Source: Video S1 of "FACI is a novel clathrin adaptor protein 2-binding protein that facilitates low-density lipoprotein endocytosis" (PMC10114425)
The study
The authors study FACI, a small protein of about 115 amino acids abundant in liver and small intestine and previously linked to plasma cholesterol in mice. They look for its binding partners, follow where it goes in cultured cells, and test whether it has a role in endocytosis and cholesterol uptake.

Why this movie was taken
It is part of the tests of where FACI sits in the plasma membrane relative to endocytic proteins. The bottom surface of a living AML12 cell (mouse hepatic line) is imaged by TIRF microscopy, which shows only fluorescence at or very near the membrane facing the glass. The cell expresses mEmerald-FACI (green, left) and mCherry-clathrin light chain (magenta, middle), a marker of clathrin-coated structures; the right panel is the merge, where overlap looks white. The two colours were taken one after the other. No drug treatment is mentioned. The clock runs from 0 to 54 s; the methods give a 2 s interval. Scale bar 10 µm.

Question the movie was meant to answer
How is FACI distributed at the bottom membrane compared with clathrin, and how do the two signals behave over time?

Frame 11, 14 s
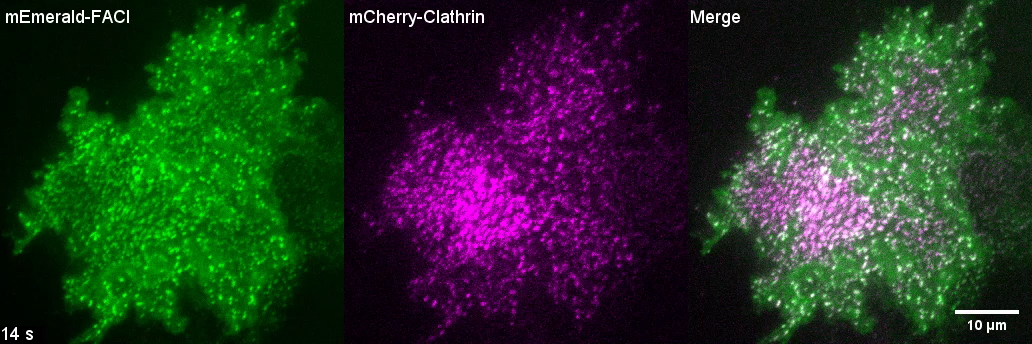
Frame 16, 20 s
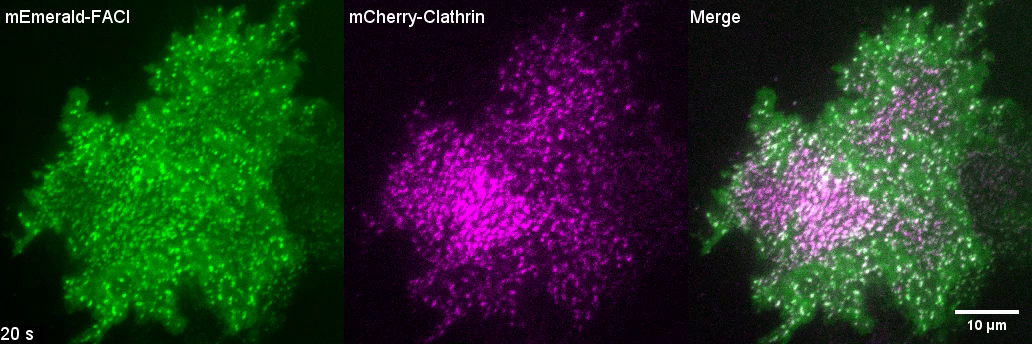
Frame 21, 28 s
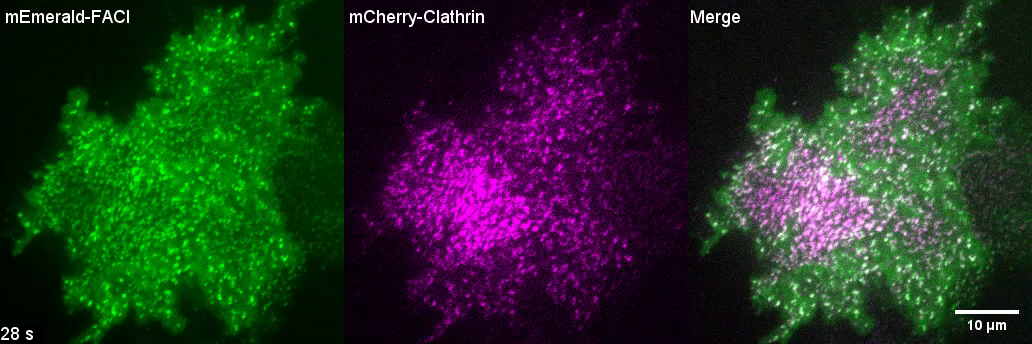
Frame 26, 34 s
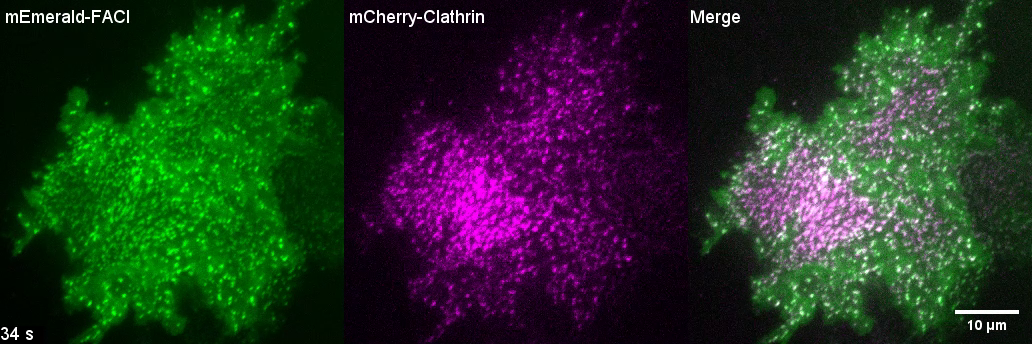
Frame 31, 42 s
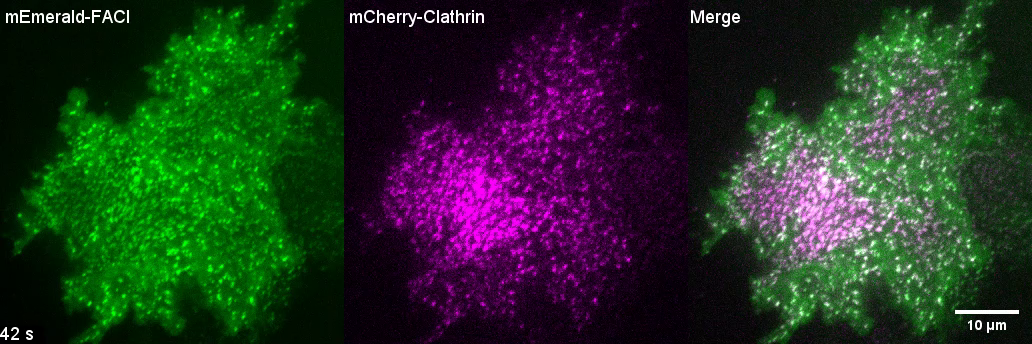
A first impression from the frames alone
At coats that are lost, FACI falls to sheet level seconds before clathrin. The frames, as followed in the notes, show several losses in the same order. In the lower right lobe FACI is gone by about 14 s and clathrin by 20 s. Between patch and right margin FACI is gone by 24 s and clathrin by 28 s. In a later case FACI is nearly gone by 34 s and clathrin by 40 s, and near the lower margin FACI is again gone first. From other work, AP2 sits at the membrane side of the coat and often dims before clathrin late in a pit's life, whereas cargo packed in a vesicle should stay with the clathrin. By inference, FACI may behave more like an AP2-bound, plaque- or rim-associated component that is released or left behind than like cargo carried in. If so, FACI might help build pits without being internalized in proportion. A simpler cause is possible: the evanescent field is shallower for the shorter excitation wavelength, so a vesicle moving inward would lose FACI signal first. FACI's high sheet background also hides its last molecules.

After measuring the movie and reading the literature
FACI dims about one second before clathrin
In one liver cell, when small clathrin coats vanished from the bottom membrane, the protein FACI faded before clathrin in 116 of 165 cases, by about a second on average, but imaging and timing effects could explain some or all of that lead.

What could not be tested comes first. No movie swaps the colours, pairs full-length FACI with AP2 over time, puts a cargo in the FACI colour or marks scission, and only one cell shows FACI with clathrin. The offset-free comparison that could be run was inconclusive. The cause of the lag is therefore open.

What is seen is a modest order. When a clathrin coat disappeared outside the crowded patch, FACI reached half-loss first in 116 of 165 events and clathrin first in 49; the median lead was 1.2 s, less than one frame interval. FACI led by more than 2 s in 65 and clathrin in 21. Isolated spots gave the same value (n=76, 1.3 s). The reader's three regions behave like the rest, and the 4-6 s cases are a tail: 34 of 165 events had FACI leading by 4 s or more, 9 the reverse. Injected losses of known lag were recovered without bias. The curves part most at the start of the fall (2.0 s at 80%) and least at its end, so FACI begins to thin early more than it finishes early.

Is it biology? Appearances show a weaker FACI lead, 88 of 152 events. Losses exceed gains on the mean but not securely on the median. Wavelength-scaled field depth gives only a few tenths of a second. With AP2 in red, a coat-binding FACI fragment shows no lag (84 of 164; S3), as expected if FACI keeps time with AP2. But FACI-deltaYxxL leads AP2 in 105 of 175 losses and equally in gains (S2), and its losses do not differ from those in the main movie (p=0.32). Offsets of this size can thus arise between recordings. I keep the adaptor-like reading as the likeliest, at about 0.4.

The paper calls the signals coincidental, a fair coarse summary at 2 s sampling, and shows no traces in the figures I opened (2, 3, 4, 7 and 8). The behaviour has a close precedent: AP2, Eps15 and FCHo fall before scission while clathrin peaks there, and AP-2 separates from clathrin late in pits.

In that survey a genuine cargo, transferrin receptor, also falls early. The order of loss therefore cannot separate an adaptor left behind from cargo in a deforming pit, and this movie does not show that FACI is excluded from vesicles. What is new is only that FACI, in one cell, shows a known kind of tendency. The full 8 min recordings would supply more events.

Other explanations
1. Offset between sequentially taken colours, or another fixed recording offset. For: S2 leads equally in losses and gains (0.84 and 0.78 s); S1 gains lean the same way; the offset-free comparison is inconclusive. Against: S1 mean loss lag exceeds gain lag by 1.10 s [0.27, 1.83]; if 488 nm came first, as the Methods wording suggests without stating it, the offset would hide a FACI lead. Sole cause about 0.25.
2. Shallower 488 nm field. For: acts in this direction and on departures. Against: wavelength scaling (ratio 1.15) gives about 0.2-0.6 s at half-loss (model); 1.2 s would need a depth ratio of about 1.4-2.2, possible only if the two laser angles differed, which is not reported; no lag in S3 with the same colours. Sole cause about 0.2; a part is likely.
3. FACI released or left behind rather than internalized in proportion. Compatible, but not tested: the membrane sheet hides the fate of its molecules, and FACI is seen on internal structures. About 0.1 as a distinct claim.
4. Noise, codec, drift or selection. Injections, swapped detection channel, keyframe split and isolated spots argue against. About 0.05.

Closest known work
Nearest: PMC3062526 (opened in passages), a dual-colour TIRF survey aligned to scission, about 1,000 events per protein. AP2 mu2, Eps15, FCHo1/2 and the receptor cargo TfR7 fall before scission; clathrin, epsin, CALM and NECAP peak at scission. Same: membrane-proximal components dim before clathrin. Differs: scission clock, no FACI. It contradicts the reader's premise that cargo stays with clathrin. What is left as new: only that FACI shows the same tendency, in one cell (116 of 165 losses).
PMC2731173 (opened in passages): AP-2 incorporation levels off late and AP-2 separates axially from clathrin in pits but not plaques; no FACI.
PMC6706699 (opened in passages): AP2 phosphorylation and NECAP timing; no loss lag in the passages retrieved.
PMC4595625, PMC8976038 (not opened, abstracts): two-wavelength TIRF reads axial height, the basis of the depth rival.
PMC10114425 (source, opened): says coincidental.

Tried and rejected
Pixelwise cross-correlation peaks at zero lag, skewed to clathrin later (0.390 at +2 s, 0.361 at -2 s). The merge panel was rejected as a repeat because of a sharp shared zero-lag signal. Shifting clathrin by 1-2 frames moved the lag in the expected direction. A first run on the control movies printed nothing and was repeated. Keyframe and drift explanations rejected. Events sharp in both colours: S1 0.97 s (n=80), S3 -0.01 s (n=93), S2 1.06 s (n=103). The looser threshold in S2 gave a weaker loss lag, 0.70 s [-0.28, 1.13]. I dropped my earlier emphasis on S3 as proof of AP2-following, because S2 disagrees and the offset-free difference includes 0.

